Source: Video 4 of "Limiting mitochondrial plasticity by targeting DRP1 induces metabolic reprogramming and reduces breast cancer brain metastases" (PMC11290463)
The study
The authors compare HER2+ human breast cancer cells, parental (Pa) or latent brain metastatic (Lat, isolated by selection in mice), and ask how they handle fatty acids and what part mitochondria play.

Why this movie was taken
It is one of a pair, Pa and Lat, in which HCC1954 cells are cultured alone, without astrocytes, with a fluorescent fatty acid, BODIPY-558/568-C12. By file order this should be the Lat cells; the frames do not name the line, so Pa is not ruled out. Bright field (grey) shows the cells; red is BODIPY-C12. The legend gives 2 µM (the methods say 1 µM). One panel, IncuCyte time-lapse, field 0.56 x 0.45 mm, scale bar 200 µm. The printed clock runs from 0 to 2 days; 98 frames, so about 30 min apart (inferred).

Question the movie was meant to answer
Over two days with the labelled fatty acid, how does the red signal in the cells change, if at all, and what is the state of the cells?

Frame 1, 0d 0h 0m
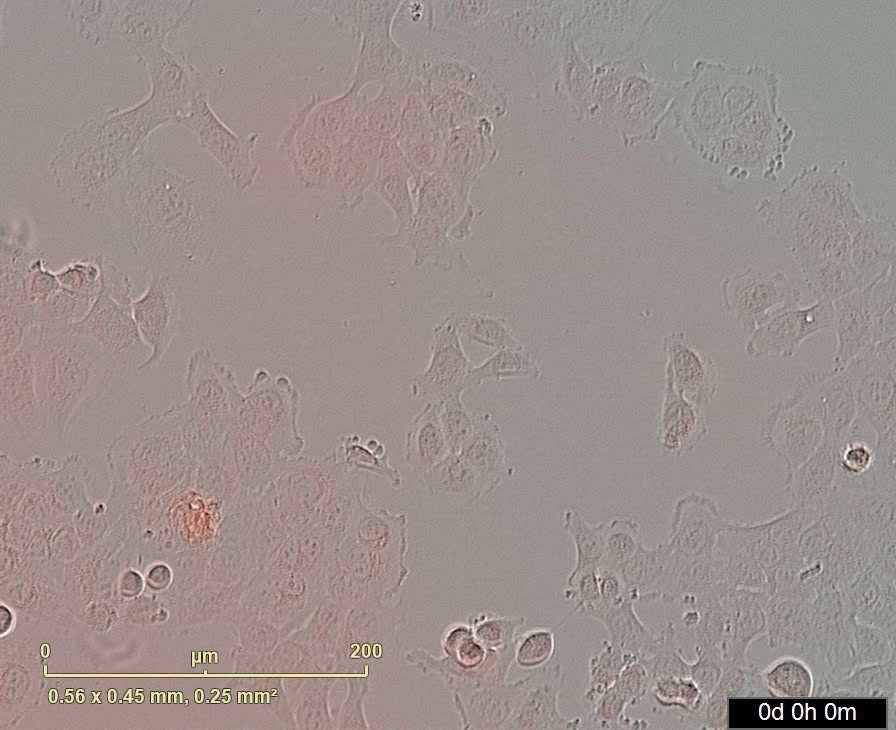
HCC1954 cells, HER2-amplified breast carcinoma cells, grow here as cohesive epithelial islands with no astrocytes to trade lipid with, so the labelled fatty acid in the medium is their only source of signal. In mammalian cells generally, a long-chain fatty acid such as BODIPY-C12 crosses the plasma membrane by diffusion or with transporters such as CD36 and FATPs. Acyl-CoA synthetases then trap it as acyl-CoA, which can be built into membrane phospholipids, stored as triglyceride in lipid droplets, or sent to mitochondria for oxidation. The movie therefore tests how much label the cells accumulate and keep; brightness alone cannot measure oxidation.

At the start most cells look healthy and subconfluent: they are flat, with clear nuclei and nucleoli, and thin ruffled margins face open substrate they could grow into. A few are rounded, either entering division or poorly attached, and one dark, shrunken cell is probably dying. Most cells carry very little BODIPY-C12, barely above an uneven background haze. One cell within an island is the exception, with strong, coarse label across its body. It may have unusual lipid stores or damaged membranes that let dye in, or be debris binding the dye; one frame cannot decide.

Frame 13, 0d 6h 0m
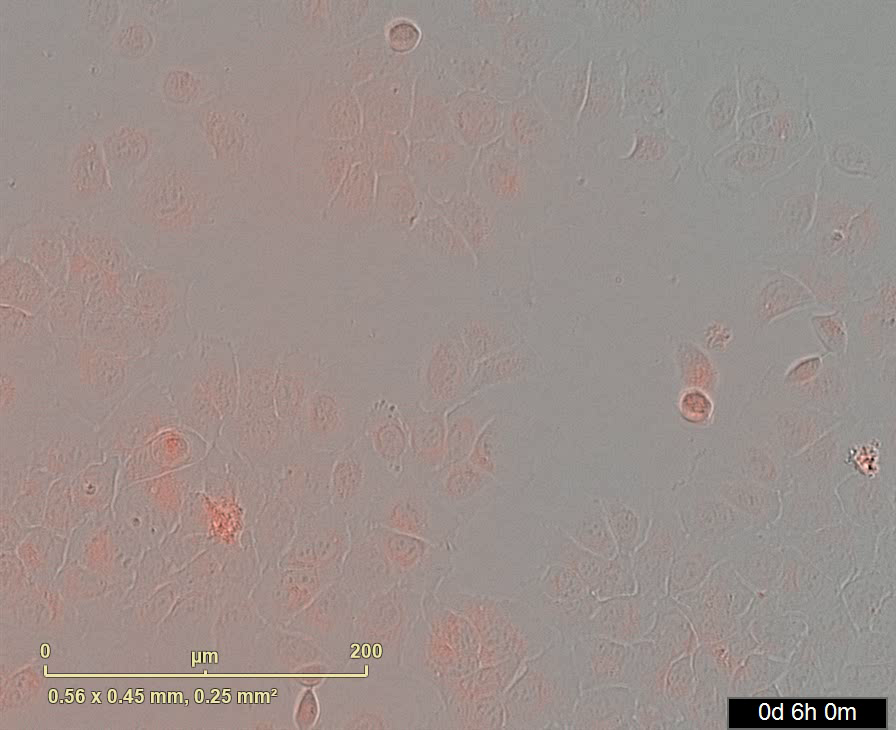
The cells load BODIPY-C12 quickly and then hold a modest amount. Within the first hour most gain a faint granular label around the nucleus, and from then to six hours it rises little beyond frame-to-frame variation. This fits fast entry and trapping in cytoplasmic membranes or small lipid stores, with uptake later balanced by turnover or limited by supply; the frames cannot say which. Because the haze is uneven, differences between distant cells are not reliable.

The cells are also spreading: lumpy, blebbed margins give way to thin lamellae, and most cells rounded at the start are gone, probably flattened or divided. Near the right-hand islands, a dumbbell pair at five hours becomes two flattened cells by six, as expected after cytokinesis. The dark, shrunken cell breaks into label-binding fragments within two hours, supporting death. The bright cell stays coarsely labelled, so its signal is stable but unexplained. Beside it, a rounded, labelled body lies within a curved cell outline from four hours, possibly engulfed.

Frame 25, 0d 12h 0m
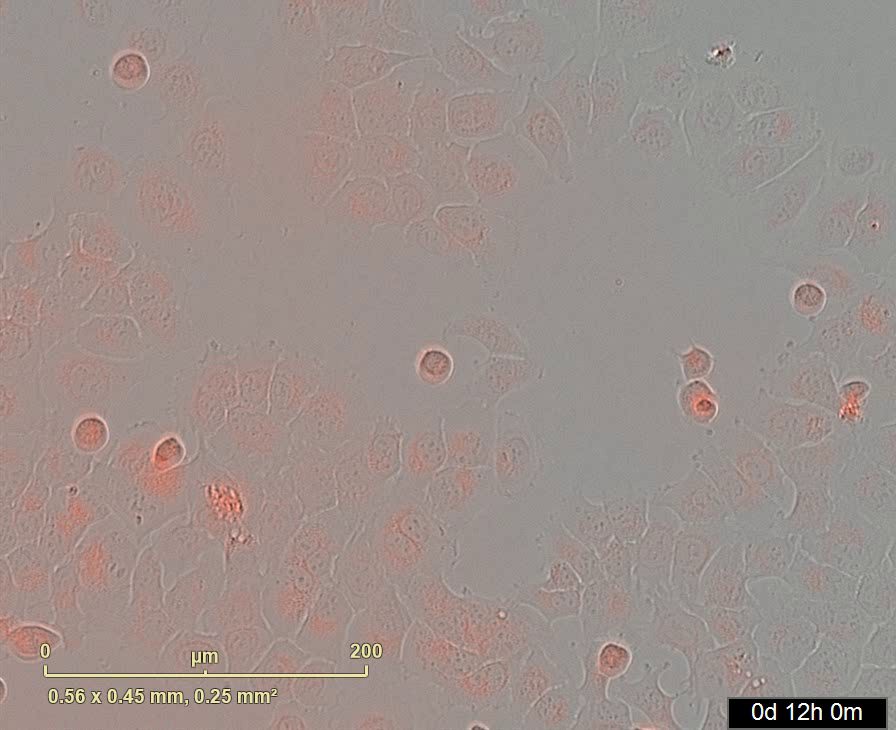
The culture is now proliferating while its BODIPY-C12 load climbs gradually: across attached areas the gain is small, but some cells that stay flat brighten by about half relative to nearby haze. Uptake therefore still slightly outpaces loss. Several flat cells have rounded into smooth, refractile spheres by twelve hours, probably entering mitosis. Near the lower edge, a sphere at nine hours is followed by an adjoining pair at ten, as expected from division. Spread cells extend their margins and tighten contacts within islands, so the dye dose is compatible with growth.

Most cells keep a granular perinuclear label, and a few lower-left cells show a denser patch beside the nucleus, perhaps ER/Golgi membrane or clustered lipid stores. Rounded cells look brighter partly because they are thicker, so this need not mean more uptake.

The strongest signals remain in abnormal bodies: fragments at the right gain label, and the coarsely bright cell becomes compact with debris beside it, favouring degeneration. The suspected engulfed body does not settle the matter: its surrounding cell contracts by eight hours, and by ten two bodies lie side by side, weakening the engulfment reading.

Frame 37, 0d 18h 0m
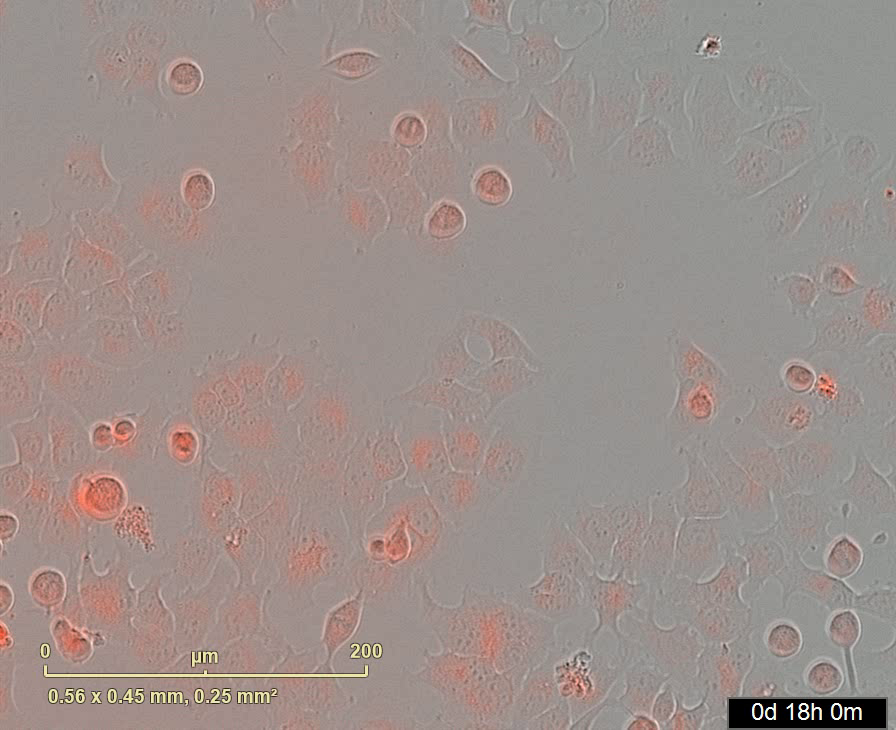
Division and death now run side by side: most rounded cells that resolve have cleaved, while a few break up. A central sphere and one at the upper left split into pairs by thirteen hours and re-spread, supporting the mitotic reading. A left-hand sphere, round since twelve hours, is lobed at 17:30 and a pair of small bodies at eighteen, so it probably divided after a slow mitosis. New spheres accumulate by eighteen hours, one with a dark central band that may be a metaphase plate. A sphere near the lower edge instead turns lobed at 15:30 and is a labelled bleb cluster by seventeen hours, probably through apoptosis. A lower-central one becomes lobed at the same time but leaves two unequal bodies that persist, one of them tapering by eighteen; rough division is likelier than death. Without an untreated control, dye toxicity cannot be separated from baseline death or phototoxicity.

Attached cells keep gaining perinuclear BODIPY-C12: well-followed cells that stay flat brighten by more than half in six hours, so thickness does not explain it. The brightest signals are still in compact or dying cells. The coarsely labelled body is dragged as its neighbour contracts and rounds, then lies as dimmer granules, strongly favouring debris. At the right, the paired bodies re-spread, but a labelled sphere remains within or on one, so engulfment stays possible.

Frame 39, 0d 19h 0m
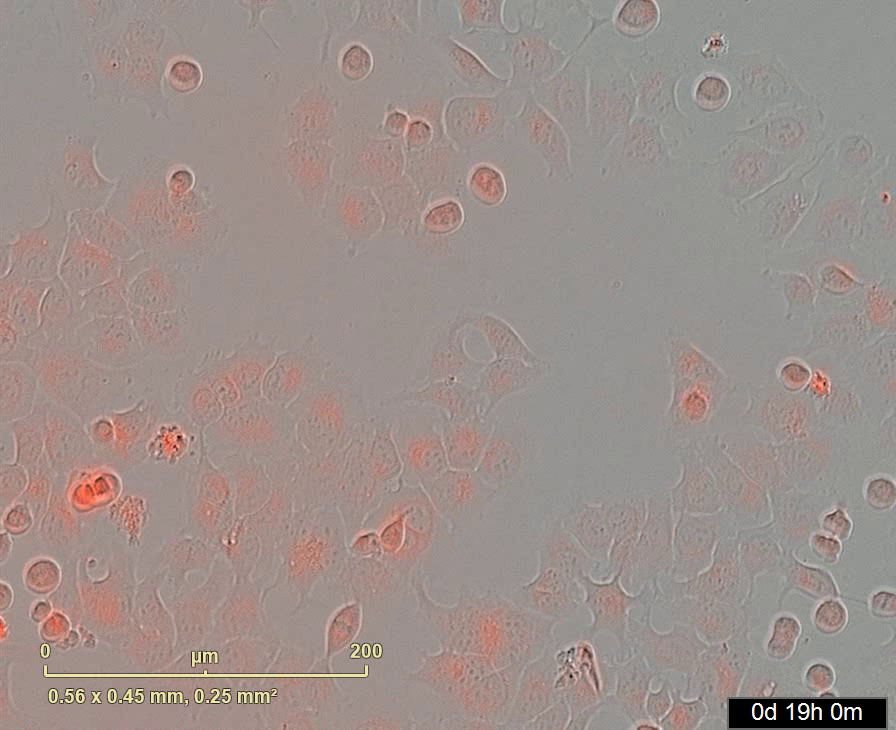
Mitotic entry and exit are now fast: cells round up within about half an hour and others cleave in a similar time. The upper-central sphere with a dark midline band becomes two touching cells by 18:30, supporting a metaphase plate. At the lower right, another sphere yields a pair and a neighbour pinches into a peanut shape, probably in cytokinesis, while spindle-shaped and flat cells near the top become new spheres. Of the left-hand pair of small bodies, one flattens into a labelled cell, as expected of a viable daughter.

Apoptosis is probably just as abrupt: a compact, strongly labelled cell at the left erupts into blebs by 18:30 and remains a BODIPY-C12-bearing cluster. The lower-left blebbing cell separates into rounded bodies. The large bright sphere beside the left-hand debris now holds two lobes split by dark clefts; division, degeneration or cell-in-cell contact all remain possible.

Attached cells keep the same perinuclear label, so this hour changes cell fate more than lipid load.

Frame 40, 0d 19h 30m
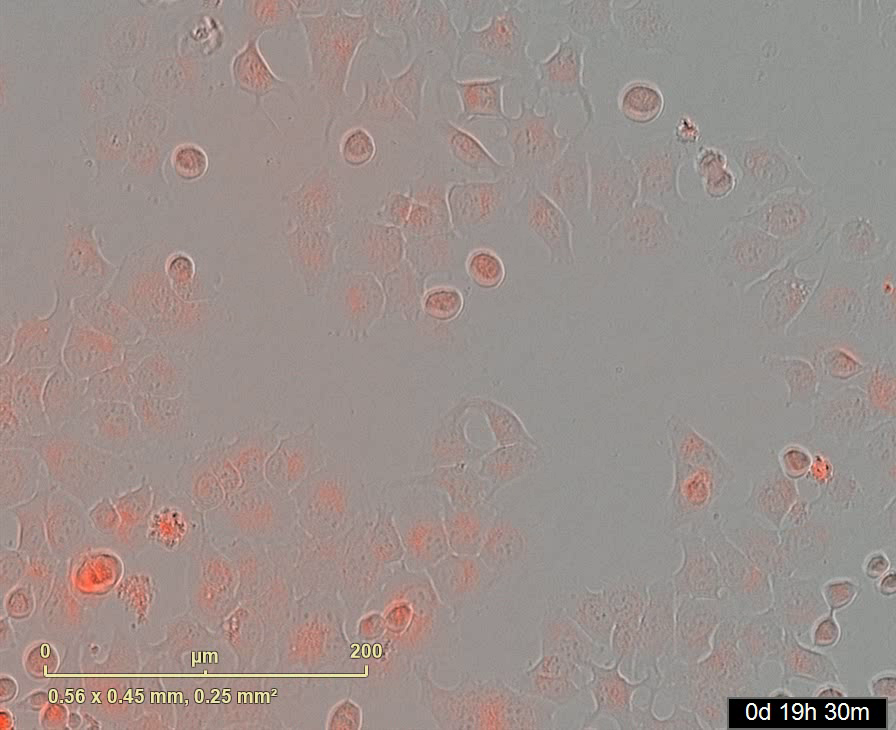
Cytokinesis and re-spreading dominate this half hour, showing that many mitoses here end in viable daughters. The upper-central pair flattens into two adjoining cells with a fresh shared border, and the small round cell beside the left-hand labelled fragments also settles onto the substrate. At the right edge a sphere becomes two small cells, while the lower-right pair pulls apart with a thin strand between them, probably an intercellular bridge or retraction fibre. An upper-right sphere pinches into two rough lobes; cleavage with blebbing is likely, but early apoptosis would look similar. Several other spheres stay round, so mitotic duration varies or some are stalled.

The large, strongly labelled sphere loses its clefts and is a single rounded body again, arguing against completed division; degeneration or cell-in-cell contact remain possible. Attached cells keep their modest perinuclear BODIPY-C12. The field has shifted, so cells appearing at the top or leaving at the bottom are not births or losses.

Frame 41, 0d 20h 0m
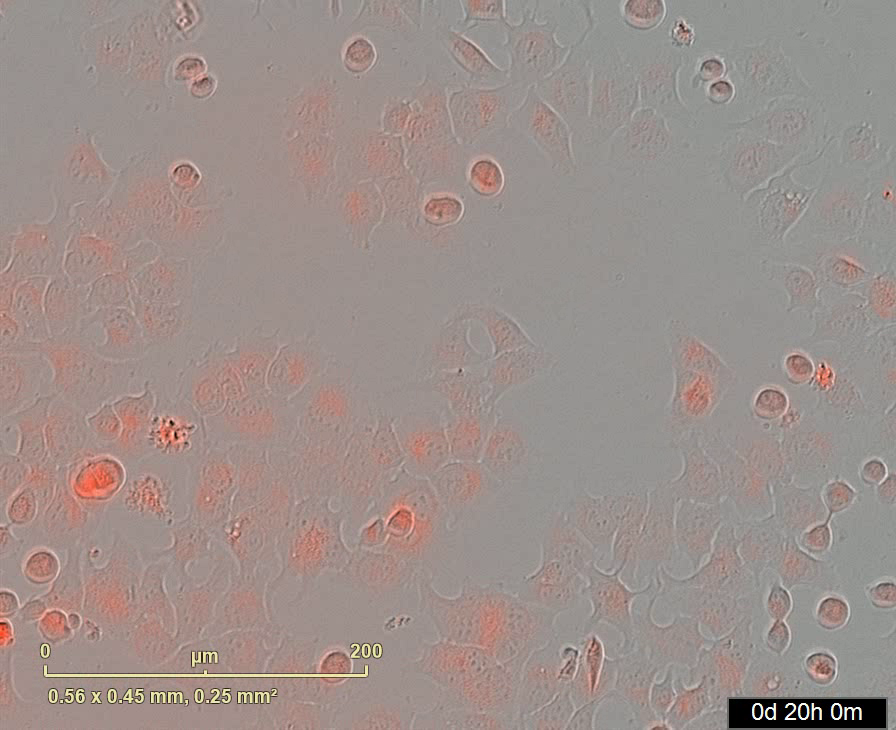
Mitosis keeps moving cells through, and more of the spheres now prove to be dividing. The upper-right cell that pinched into rough lobes is now two smooth, round daughters, favouring cytokinesis with blebbing over apoptosis. An upper-left sphere has cleaved into a touching pair, while a flat cell near the right-hand labelled fragments has rounded up, probably entering mitosis. One of the two central spheres is now more oval, perhaps elongating before cleavage; its neighbour and several others stay round.

Exit from division is less uniform: the lower-right daughters remain tethered by a thin strand, consistent with delayed abscission or a retraction fibre. A small round cell beside the strongly labelled one at lower centre becomes angular, suggesting renewed adhesion.

The left-hand labelled fragments scatter further, as expected of a dead cell, and the large bright sphere persists unresolved. Attached cells hold the same perinuclear BODIPY-C12, so lipid load again does not track these shape changes. The field has shifted again, exposing new cells along the bottom.

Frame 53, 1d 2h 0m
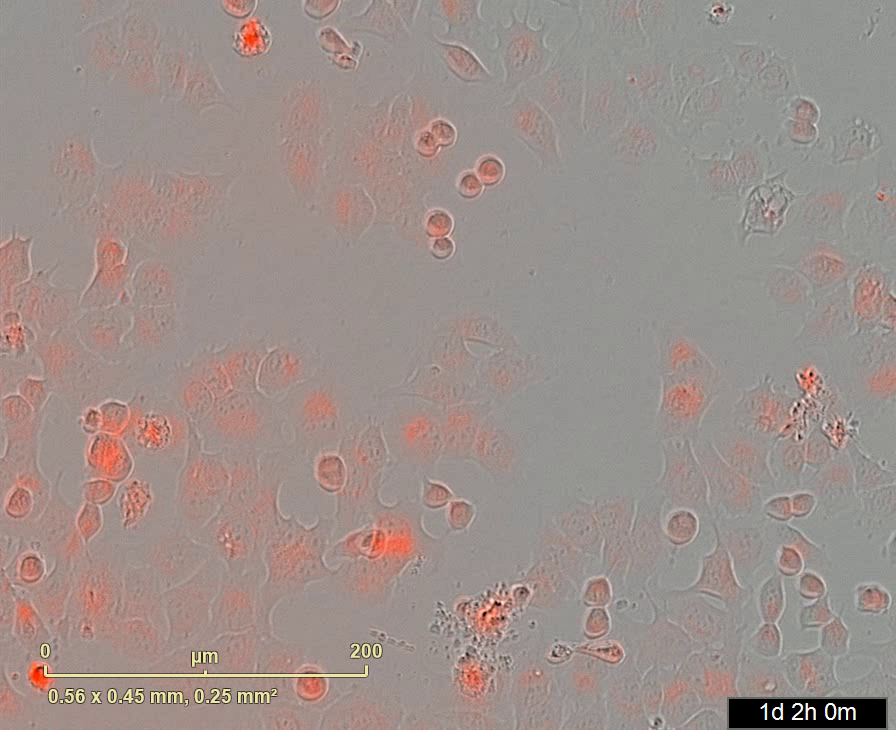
Mitotic fates diverge over these six hours, while attached cells keep adding BODIPY-C12; well-followed flat ones gain about a third to a half. Both long-rounded central cells divide, one by twenty-three hours and its neighbour at 1d 0:30, some seven to eight hours after rounding, so slow mitosis here can still succeed. A third cell beside them rounds only at 1d 1h and has cleaved by 1d 2h. Of the two spheres beside the right-hand labelled fragments, one divides and re-spreads, whereas the other fragments, probably by apoptosis. The upper-central sphere becomes irregular and blebbed, so it may also be failing.

The large, strongly labelled cell turns angular and apparently re-adheres by twenty-two hours, weakening the degeneration reading; a neighbour emerging against it divides by 1d 1h. An upper-right cell's clear vacuoles enlarge, then it contracts; they carry little BODIPY-C12, so swollen endosomes seem likelier than labelled lipid droplets.

The lower-central patch of label roughly doubles while its flat cell stays spread, so this gain is accumulation, not rounding. Near the lower edge, two large, fully spread, labelled cells burst into bleb clusters where they lie, one by 1d 1:30 and its neighbour by 1d 2h. The debris there is thus local, and spread cells can die within half an hour.

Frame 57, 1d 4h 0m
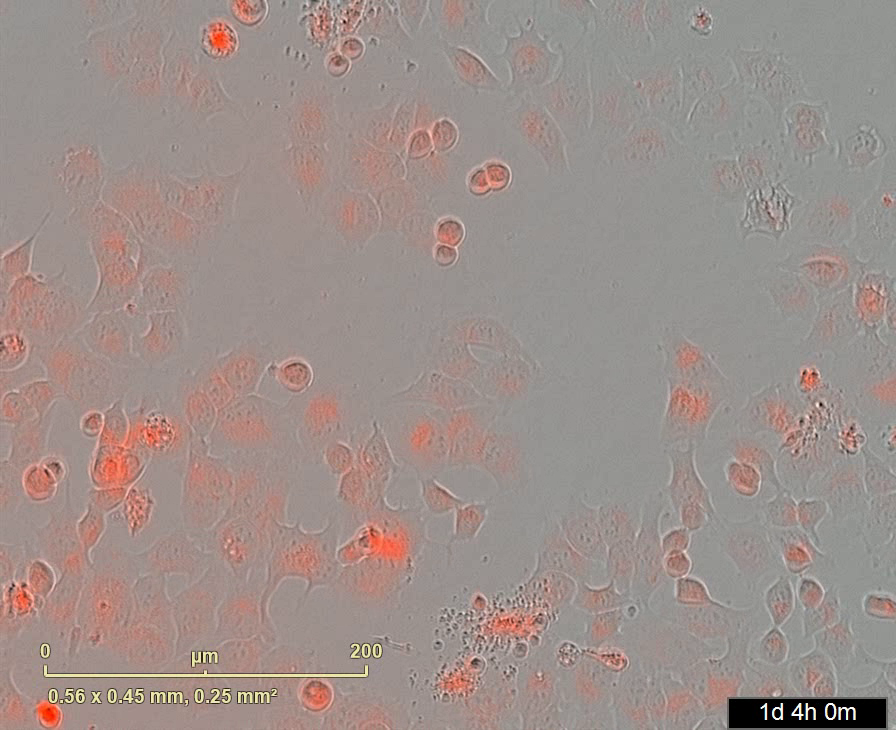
The population still splits between productive division and abrupt death, with no clear change in BODIPY-C12 load in most attached cells over these two hours. In the left-central island, one oval cell cleaves by 1d 3h and its daughters soon settle, while a flat cell in the island above rounds up within half an hour and stays spherical. At the lower right, two neighbouring spheres cleave in turn. The three central pairs remain largely round for hours; two followed slow mitoses but the third did not, so weak local adhesion may matter as much as mitotic delay.

The blebbed upper-central cell becomes two smooth spheres by 2:30, making division likelier than failure.

An elongated, strongly labelled cell at the lower left collapses into blebs by 3:30, probably by apoptosis; compaction would concentrate its existing lipid label without new uptake. Nearby, a rounded cell first shows a dark inclusion, then has a small sphere against it: extrusion, a large bleb or separation of a cell-in-cell pair are possible. The vacuolated upper-right cell stays shrunken and weakly labelled.

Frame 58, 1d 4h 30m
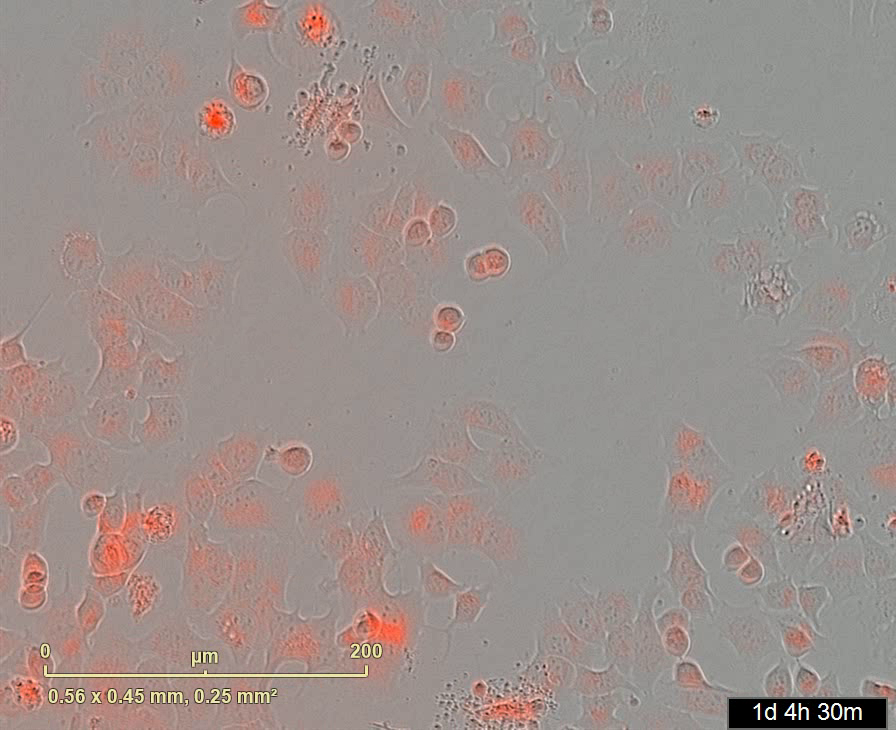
Cytokinesis and re-adhesion continue over this half hour without a clear change in BODIPY-C12 load in attached cells. Near the right-hand labelled fragments, an oval rounded cell with a dark midline cleaves into two distinct lobes, so furrow ingression was probably completed within this interval. In the left-central island a small round daughter loses its refractile rim and flattens against its neighbours, as expected when adhesions rebuild. The lower daughter of a lower-right pair also becomes oval, while the three central pairs stay round and the sphere above the left-central island remains held by a thin attachment.

At the far left, the rounded cell and its small companion now form a banded stack, so division joins the earlier possibilities. The labelled blebs of the cell that collapsed at the lower left lie against an intact rounded neighbour, so death there has not spread to it. At the right edge, a strongly labelled cell rounds up; its brighter signal probably reflects thickness more than uptake. Against the strongly labelled lower-central cell, an irregular body gains a smooth round outline, either rounding or being enclosed.

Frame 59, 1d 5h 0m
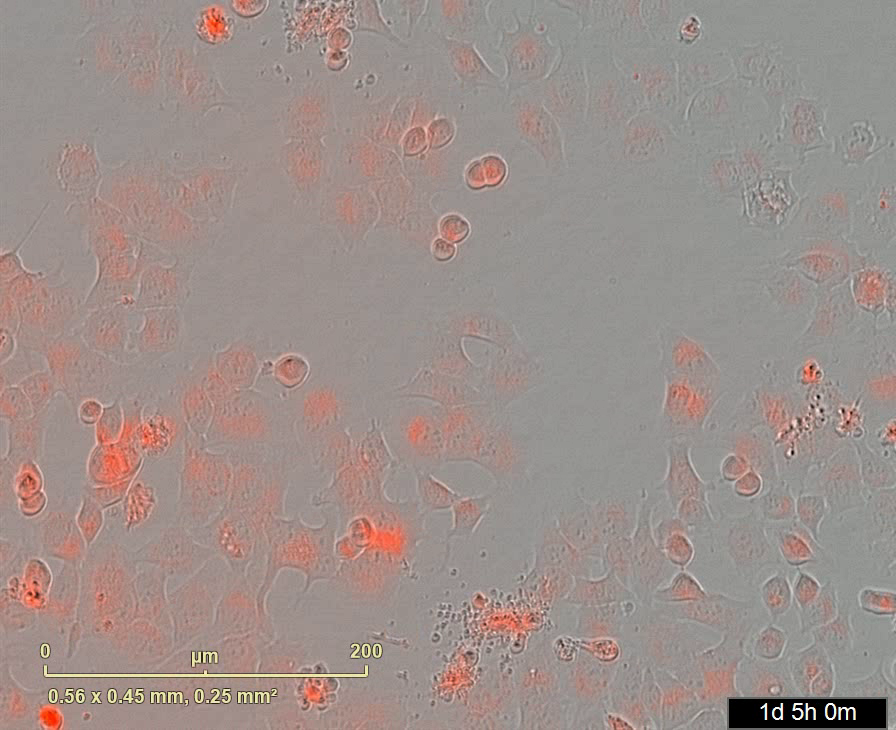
Division and death go on at the individual-cell level in this half hour, with no clear change in the modest perinuclear BODIPY-C12 of attached cells. The three central pairs remain refractile and mostly round, two after slow divisions and one after a quick one, so re-adhesion there is still delayed, whereas cells elsewhere flattened within about an hour. The sphere above the left-central island stays tethered and becomes slightly angular, which could be early re-spreading or only a change in rounding.

At the far left, the banded stack resolves into a larger labelled cell and a smaller one beneath it, so two touching bodies now look likelier than one banded cell; division and release from a cell-in-cell pair both still fit. Against the strongly labelled lower-central cell, the rounded body has a sharper rim and a distinct labelled lobe beside it, which weakens simple enclosure.

At the lower left, the labelled remnant of the cell that collapsed at 3:30 now overlaps its intact oval neighbour; contact, or the start of engulfment of the corpse, are both possible. The field has shifted, so the labelled debris along the bottom is back in view, not a burst of death.

